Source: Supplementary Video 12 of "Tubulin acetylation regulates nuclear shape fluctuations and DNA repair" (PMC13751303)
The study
The authors damage DNA in cultured human cells with drugs or X-rays and test how microtubules, tubulin acetylation and nuclear mechanics relate to the behaviour and repair of double-strand breaks.

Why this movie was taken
It compares irradiated cells with and without palbociclib, a CDK4/6 inhibitor given 24 h before irradiation to arrest cells in G1. Grey is fluorescently tagged 53BP1, whose foci mark double-strand breaks. Three separate nuclei are shown side by side, without labels; from the caption order they are presumably, left to right: palbociclib, 2 h after irradiation; no palbociclib, 8 h; palbociclib, 8 h. Live spinning-disk imaging, one frame every 30 s for 10 min (21 frames). The scale bar is unlabelled; it is 5 µm in the matching figure. Unsure: the caption says ATAT1 knockout cells with 53BP1–mCherry, 2 days after irradiation, but the figure and text indicate RPE-1 cells with 53BP1–RFP at 2 or 8 h; the irradiation dose is probably 2 Gy.

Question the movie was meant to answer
How do 53BP1 foci move within the nucleus over 10 min in each condition, and do the conditions differ?

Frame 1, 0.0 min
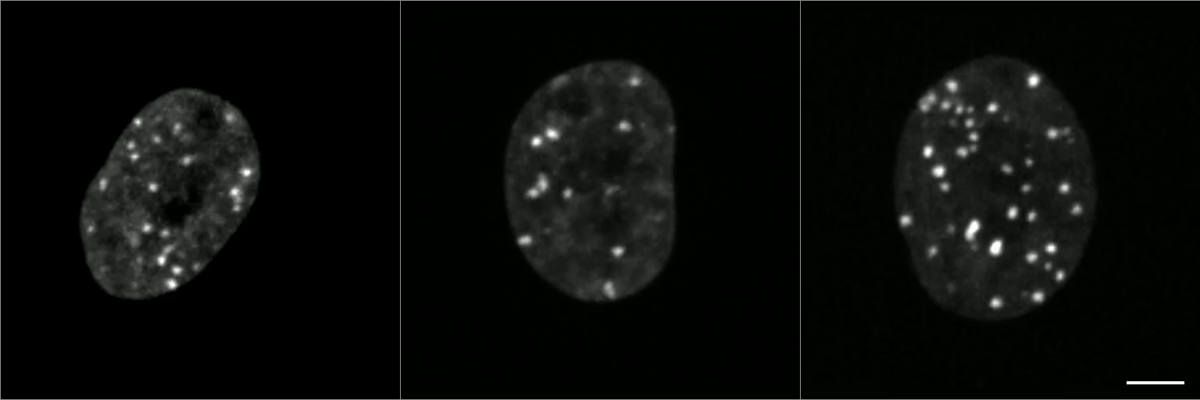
These human nuclei are marking broken DNA with 53BP1. From other work, ATM signalling after a double-strand break leads to γH2AX, MDC1 and RNF168-dependent ubiquitination of nearby histones. 53BP1 binds this modified chromatin, restrains end resection and favours end joining, the main repair route in G1. Each focus is thus a broken site with its flanking chromatin, or a cluster of them. It can move by local chromatin fluctuation, or as cytoplasmic microtubules push on the envelope or pull through LINC complexes. Palbociclib blocks CDK4/6, keeping RB active and cells in G1, so the movie asks whether cell-cycle state or time after irradiation changes this motion.

All three nuclei still carry foci above a diffuse pool of unbound or weakly bound 53BP1, which is largely excluded from dark regions, probably nucleoli. The presumed 2 h palbociclib nucleus has about twenty mostly small foci, several near its edge and some in close groups. The presumed untreated 8 h nucleus has roughly a dozen, consistent with partial repair. The presumed palbociclib 8 h nucleus has thirty or more, some large, perhaps clustered breaks or slow repair. One nucleus per condition cannot establish a repair difference, and mobility cannot be judged from a single frame.

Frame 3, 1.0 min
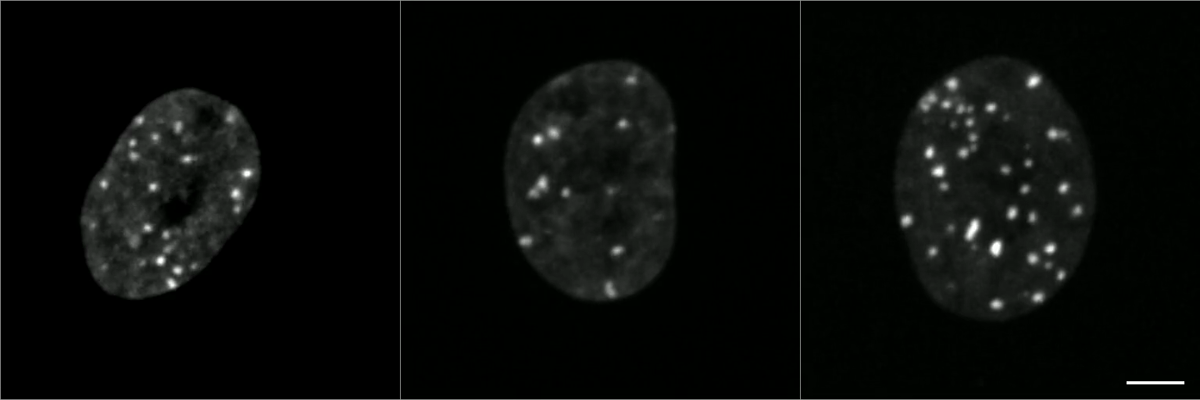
Broken sites in all three nuclei are mostly jiggling in place, as expected if each 53BP1-coated domain is still tethered in its chromatin fibre and held by its neighbours. Most foci shift by only about 0.1–0.2 µm over the minute, close to what can be judged by eye. In the presumed untreated 8 h nucleus, the focus near the upper envelope moves perhaps 0.3 µm while others barely move, so this is not a shift of the whole nucleus. Thermal and ATP-dependent chromatin fluctuations probably suffice, and no envelope indentation points to a microtubule push.

Close neighbours stay distinct: the paired foci and the two-lobed cluster in that nucleus neither fuse nor separate, and the large foci of the presumed palbociclib 8 h nucleus hold their shape. Some foci in the untreated nucleus dim slightly, but bleaching or axial drift could explain this, so it is not evidence of repair. No clear mobility difference between conditions is visible yet.

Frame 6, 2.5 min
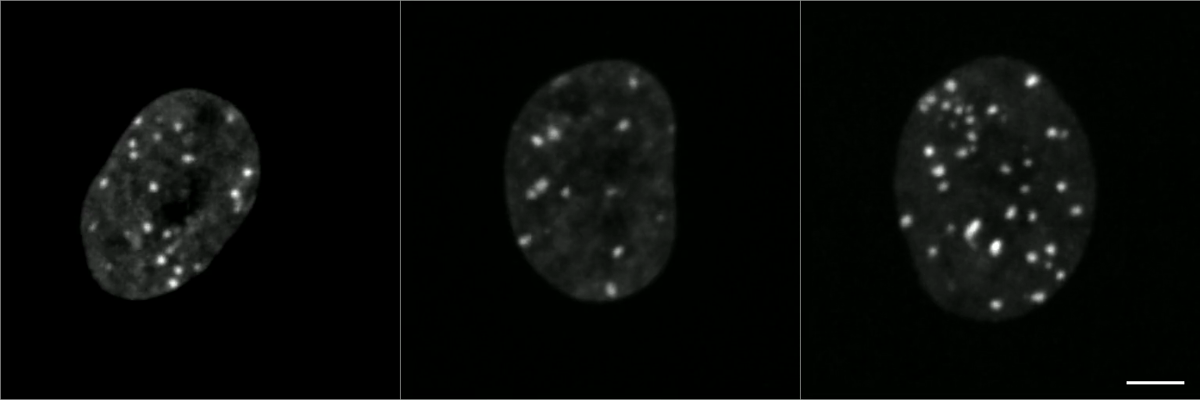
Broken sites in all three nuclei stay confined to their own patches of chromatin. Most foci end this longer interval only about 0.1–0.2 µm away, little more than in the first minute. Directed transport would have added up, so small displacements that do not build suggest back-and-forth motion on a tether. The focus near the upper envelope of the presumed untreated nucleus also just wavers over a few tenths of a micrometre, so its earlier shift did not begin a sustained move.

The 53BP1 domains change shape more than place. In the untreated nucleus, the elongated focus at the lower envelope rounds up. In the presumed 2 h palbociclib nucleus, the lower of two neighbours near the edge draws out towards its partner without clearly fusing. Local chromatin flexing or slight axial tilt could explain both. Smooth envelopes and steady neighbours give no sign of a microtubule push, and no condition is clearly more mobile.

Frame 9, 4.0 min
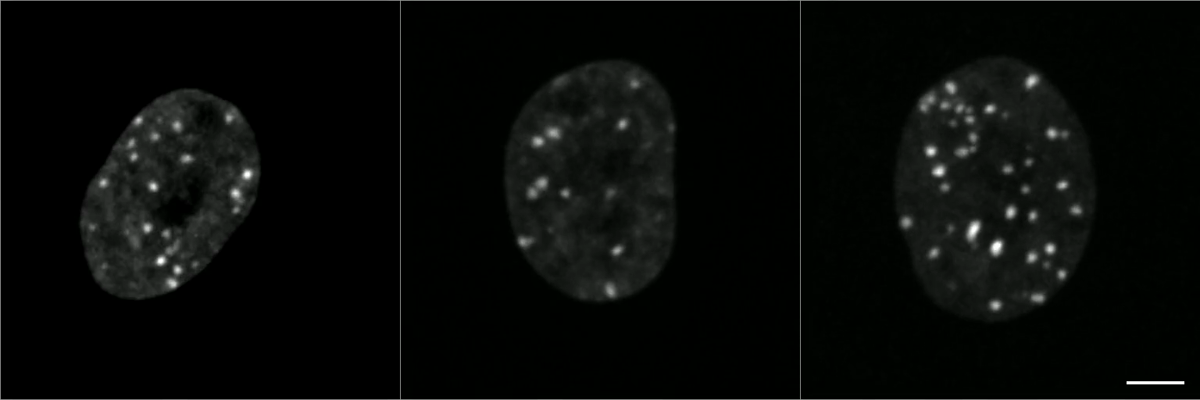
Broken sites keep rattling within their own chromatin neighbourhoods. Over these 90 s most foci in all three nuclei again end within about 0.1–0.2 µm of where they began, and their spatial arrangement persists, as expected if the surrounding polymer pulls them back.

The clearest changes are within close groups. In the presumed 2 h palbociclib nucleus, the faint tail below a bright focus near the envelope resolves back into a small separate spot, as it was at the start, and the paired foci on the opposite side move apart by about 0.2 µm. A focus at the lower envelope spreads sideways into two lobes at 3.0–3.5 min but is compact again by 4.0 min, so its subdomains only part briefly. In the presumed untreated nucleus, the two-lobed cluster now shows two clearer lobes. These are probably distinct 53BP1 domains on flexible chromatin, loosening or tilting relative to one another. Slight focal drift could also explain them, so they do not show repair or new breaks.

The large foci of the presumed palbociclib 8 h nucleus stay put without merging. No nucleus shows sustained directed motion, and no condition is clearly more mobile by eye.

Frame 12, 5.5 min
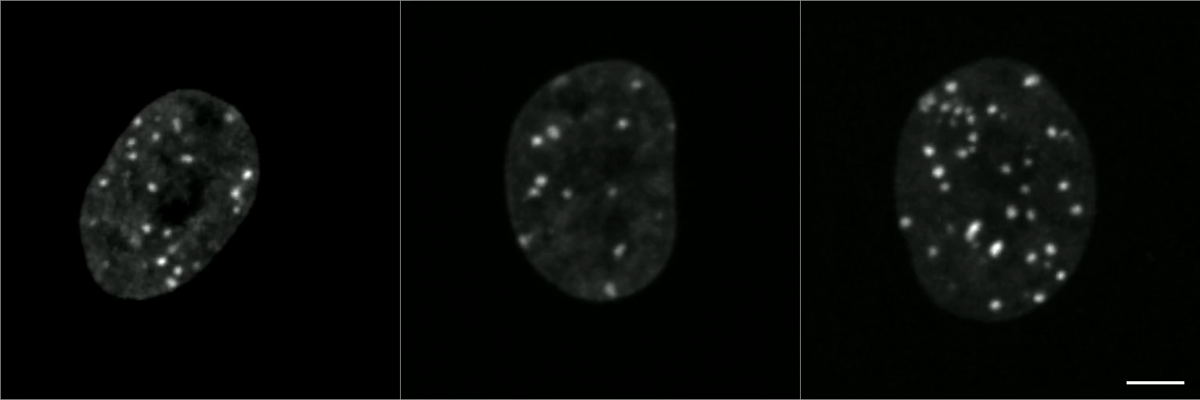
Broken sites remain caged in their chromatin neighbourhoods; what changes is the shape of individual 53BP1 domains. In the presumed 2 h palbociclib nucleus, a compact focus in the upper interior stretches over about a minute into a short rod and stays that way, while nearby foci barely move. A rigid turn or push on the nucleus would have carried them along, so the flanking chromatin of that one site probably unfolded or tilted into the imaging plane, or two overlapping domains moved apart.

In the presumed untreated nucleus, the two-lobed cluster draws out and its lobes end more distinct, supporting the idea of two linked domains; its brightness shifts between frames could be axial wobble. In the presumed palbociclib 8 h nucleus, a faint companion beside a focus at the lower envelope fades, through merging or leaving focus, which cannot be separated here. The large foci hold firm. Displacements stay near 0.1–0.3 µm, with no directed runs or clear difference between conditions.

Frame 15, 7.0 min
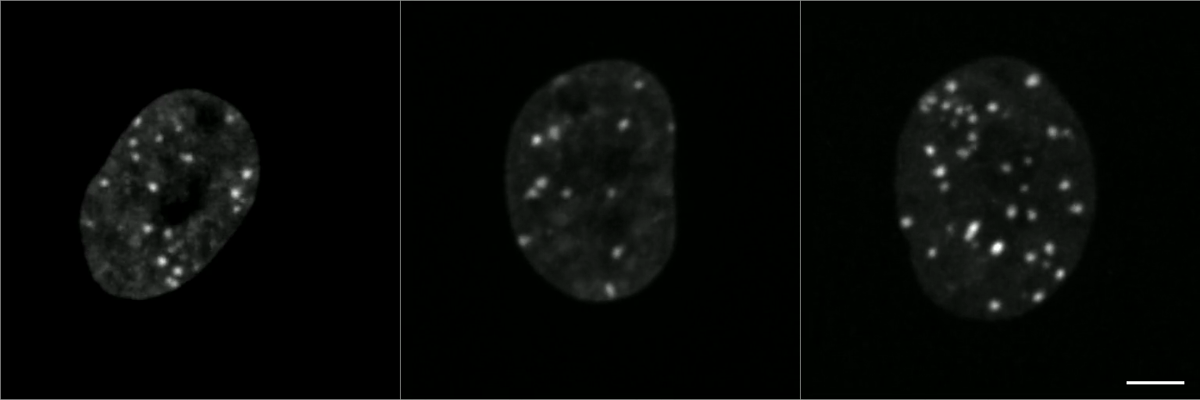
Broken sites stay caged, but the rod-shaped 53BP1 domain in the presumed 2 h palbociclib nucleus loses its form and then its signal. Beside the upper dark region, probably a nucleolus, the rod thins from 6.0 to 6.5 min without losing total 53BP1 signal, as expected if its chromatin is stretching or turning. By 7.0 min about a third of that signal has gone, and only a small spot at its lower end and a faint trail remain. The diffuse pool and nearby foci do not drop in step, so bleaching or drift of the whole nucleus is unlikely. The flanking chromatin probably moved partly out of the optical section; local 53BP1 release is also possible, but this does not show repair.

In the same nucleus, the focus at the lower envelope becomes two-lobed again, as it did briefly at 3.0–3.5 min, and the small spot that showed at 5.0 min beside the group at the opposite edge stands clear again from 6.0 min. Both fit subdomains shifting on flexible chromatin.

In the other two nuclei, the foci keep their arrangement, including the two-lobed cluster and the large foci, with shifts of about 0.1–0.2 µm. A small focus at the flattened side envelope of the presumed untreated nucleus begins to stand out more from the diffuse pool, through 53BP1 gain or movement into focus. The 2 h nucleus reshapes most, but one nucleus cannot establish a difference between conditions.

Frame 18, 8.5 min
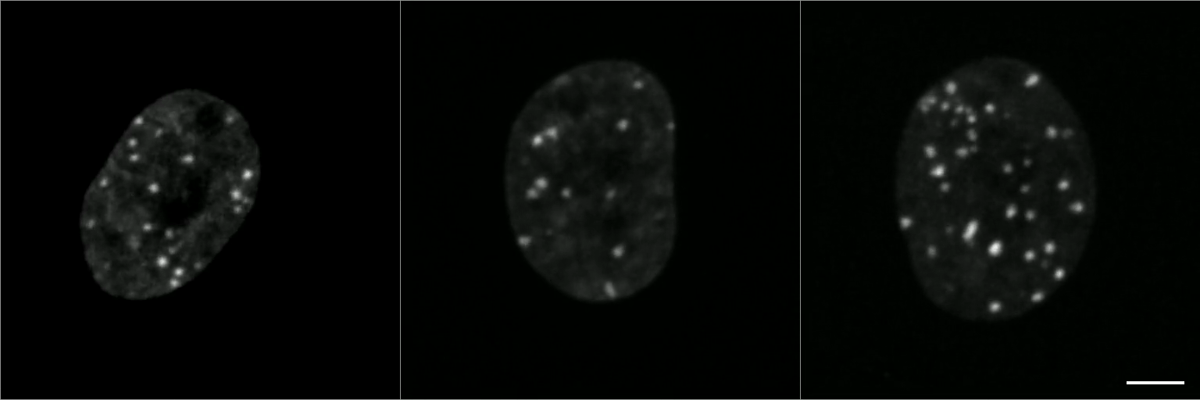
One broken site in the presumed 2 h palbociclib nucleus makes the largest single move so far while its neighbours stay caged. The focus next to the fading rod, toward the near envelope, shifts about 0.5 µm toward the upper nuclear pole between 7.5 and 8.5 min, stretching and dimming as it goes. The paired foci beside it and the focus nearer the centre move little, so this is a local shift of one chromatin patch and not a turn of the nucleus. Chromatin flexing could cause it; nothing here shows what pulled or pushed.

The neighbouring rod regains its shape but not its signal. Reduced to a spot and trail at 7.0 min, it is a dim short rod at 7.5–8.0 min and a faint streak at 8.5 min, holding about half the 53BP1 signal it had at 6.5 min. Its chromatin therefore still flexes, but part of it has left the optical section or released 53BP1; neither can be told from completed repair.

The focus at the lower envelope goes from two lobes to one, back to two and then compact, as expected of neighbouring subdomains wobbling on flexible chromatin without fusing. A focus beside the large dark region also dims more than bleaching explains, probably by moving axially.

In the presumed untreated nucleus, the two-lobed cluster persists and the small side-envelope focus continues to gain contrast. The presumed palbociclib 8 h foci mostly shift by 0.1–0.2 µm without rearranging. The envelopes show no visible indentation.

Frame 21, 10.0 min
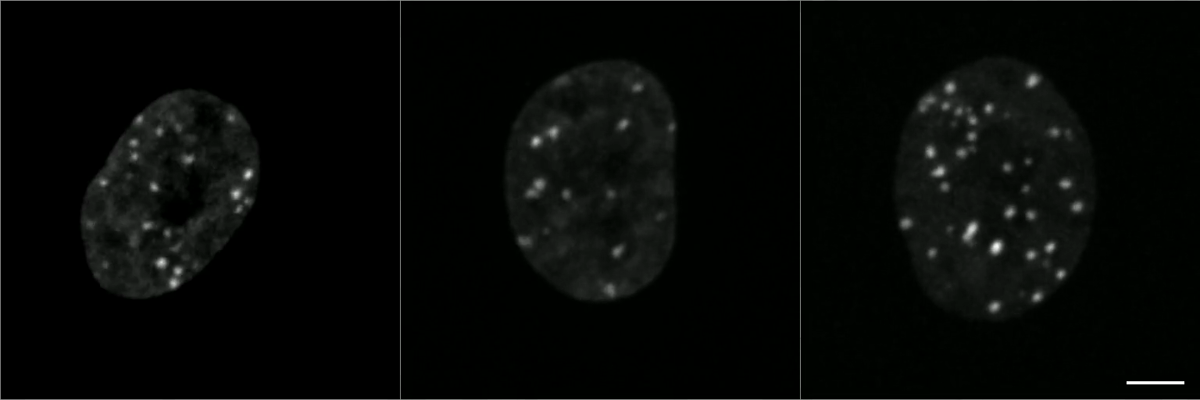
Broken sites end the 10 min still close to where they began, with their arrangement recognisable in all three nuclei, but two have settled about 0.6 µm away. In the presumed 2 h palbociclib nucleus, the focus that moved by 8.5 min stays in its new place, so that shift was one step and not a run. The streak beside it resolves into two small spots at 9.0 min, of which the lower remains faintly at 10.0 min. Its signal stays well below the early level, so part of this domain is out of the optical section or has lost 53BP1. Near the opposite envelope, a faint companion blurs into its group and separates again by 10.0 min, so brief contact does not mean fusion.

In the presumed untreated nucleus, the focus below the upper envelope has wandered inward to about 0.6 µm from its start, while most foci there are within 0.2 µm and the envelope has not moved. It got there by back-and-forth steps, so slow roaming of a looser chromatin patch is enough. The two-lobed cluster persists, and the focus at the other side envelope blurs in the last frame and loses its peak more than its total signal, so it spreads or leaves focus. The presumed palbociclib 8 h foci, including the two large domains, keep their places.

Tethered fluctuation can explain all this, but a microtubule contribution is not tested here. Motion is similarly low throughout, though the 2 h nucleus reshapes most. Only the two 8 h nuclei separate drug from time, and many cells are needed.

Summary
53BP1 binds modified chromatin around double-strand breaks, restraining end resection and favouring end joining. Each focus therefore reports a broken site plus its flanking chromatin, still tethered to a long polymer and hemmed in by neighbours. Over 10 min, broken sites in all three nuclei jiggled without long travel. Foci followed throughout ended a median 0.15–0.18 µm from their start, and mean square displacement levelled off near 0.02 µm² by about 5 min, the mark of confinement. Two sites moved further, about 0.6 µm: one near the upper envelope of the presumed untreated 8 h nucleus wandered inward, and one in the presumed 2 h palbociclib nucleus shifted mainly between 7.5 and 8.5 min and then stayed.

Shape changed more than place. In the presumed 2 h palbociclib nucleus, one interior domain stretched into a rod by 5.0–5.5 min, then lost about half its 53BP1 signal between 6.5 and 7.5 min. Its rod shape briefly returned near 8.0 min but its signal did not. Movement out of the optical section or 53BP1 release could explain this. The two-lobed cluster of the untreated nucleus persisted, and the large foci of the presumed palbociclib 8 h nucleus held. The diffuse pool faded by about a third or more in every nucleus, so gradual dimming of foci is mostly bleaching and no completed repair can be claimed.

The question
The movie answers this partly. Broken sites in every nucleus undergo confined, tethered fluctuation, and the three nuclei differ little. Bright foci have a median mean square displacement over 5 min of about 0.020 (2 h palbociclib), 0.021 (untreated 8 h) and 0.016 µm² (palbociclib 8 h), with overlapping ranges. Half-minute steps are slightly smaller in the palbociclib 8 h nucleus than in the untreated one (0.006 against 0.010 µm²), but the gap is gone by 2 min. Supplementary Video 3 of the same study gives scale: its untreated 2 h nucleus moves about as much as these, its nocodazole nucleus clearly less, and its untreated 8 h nucleus much more, with visible turning and reshaping of the nucleus. The untreated 8 h nucleus here is therefore quieter than that one, so single nuclei vary too much to judge a drug effect, or the presumed panel order is wrong. Motion above the nocodazole nucleus also means a microtubule contribution cannot be excluded. Mouse fibroblast breaks caused by PARP inhibition reached about 0.3 µm² after 10 min [PMC12174318], far more than any nucleus here. One nucleus per condition, unlabelled panels, conflicting captions and a single visible plane leave the comparison needing tracking across many cells.

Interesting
1. The presumed palbociclib 8 h nucleus carries two especially large, stable domains among many small foci (0.0–10.0 min). They could be clustered radiation breaks, or 53BP1 nuclear bodies, which mark inherited replication damage and are seen in G1 [PMC5751214], so arrest might preserve them. Radiation foci double in volume by 8 h in G2 but not in G1 cells [PMC3905848], so growth of ordinary foci is a less likely source if this nucleus is arrested. Their presence is clear; their identity is a guess. Test with unirradiated palbociclib controls, and follow cells from mitosis.

2. In the 2 h nucleus, one domain beside a probable nucleolus reshapes and loses signal, and its neighbour steps about 0.5 µm soon after, while other foci hold (5.0–8.5 min). Locally looser chromatin could allow both. Super-resolution work separates compact, stationary 53BP1 foci from amorphous ones that change shape and have faster 53BP1 turnover [PMC12461648]; this domain may have switched class. The changes are clear, the cause and any link between them uncertain. Test with fast z-stacks, chromatin and nucleolar markers, and FRAP of 53BP1.

3. Small foci crowd near one envelope region of the palbociclib 8 h nucleus, keeping separate throughout. They might be several breaks along one radiation track or chromosome territory, kept apart by tethering. Confidence is low, because chance could produce this. Test with spatial statistics over many nuclei and chromosome painting.

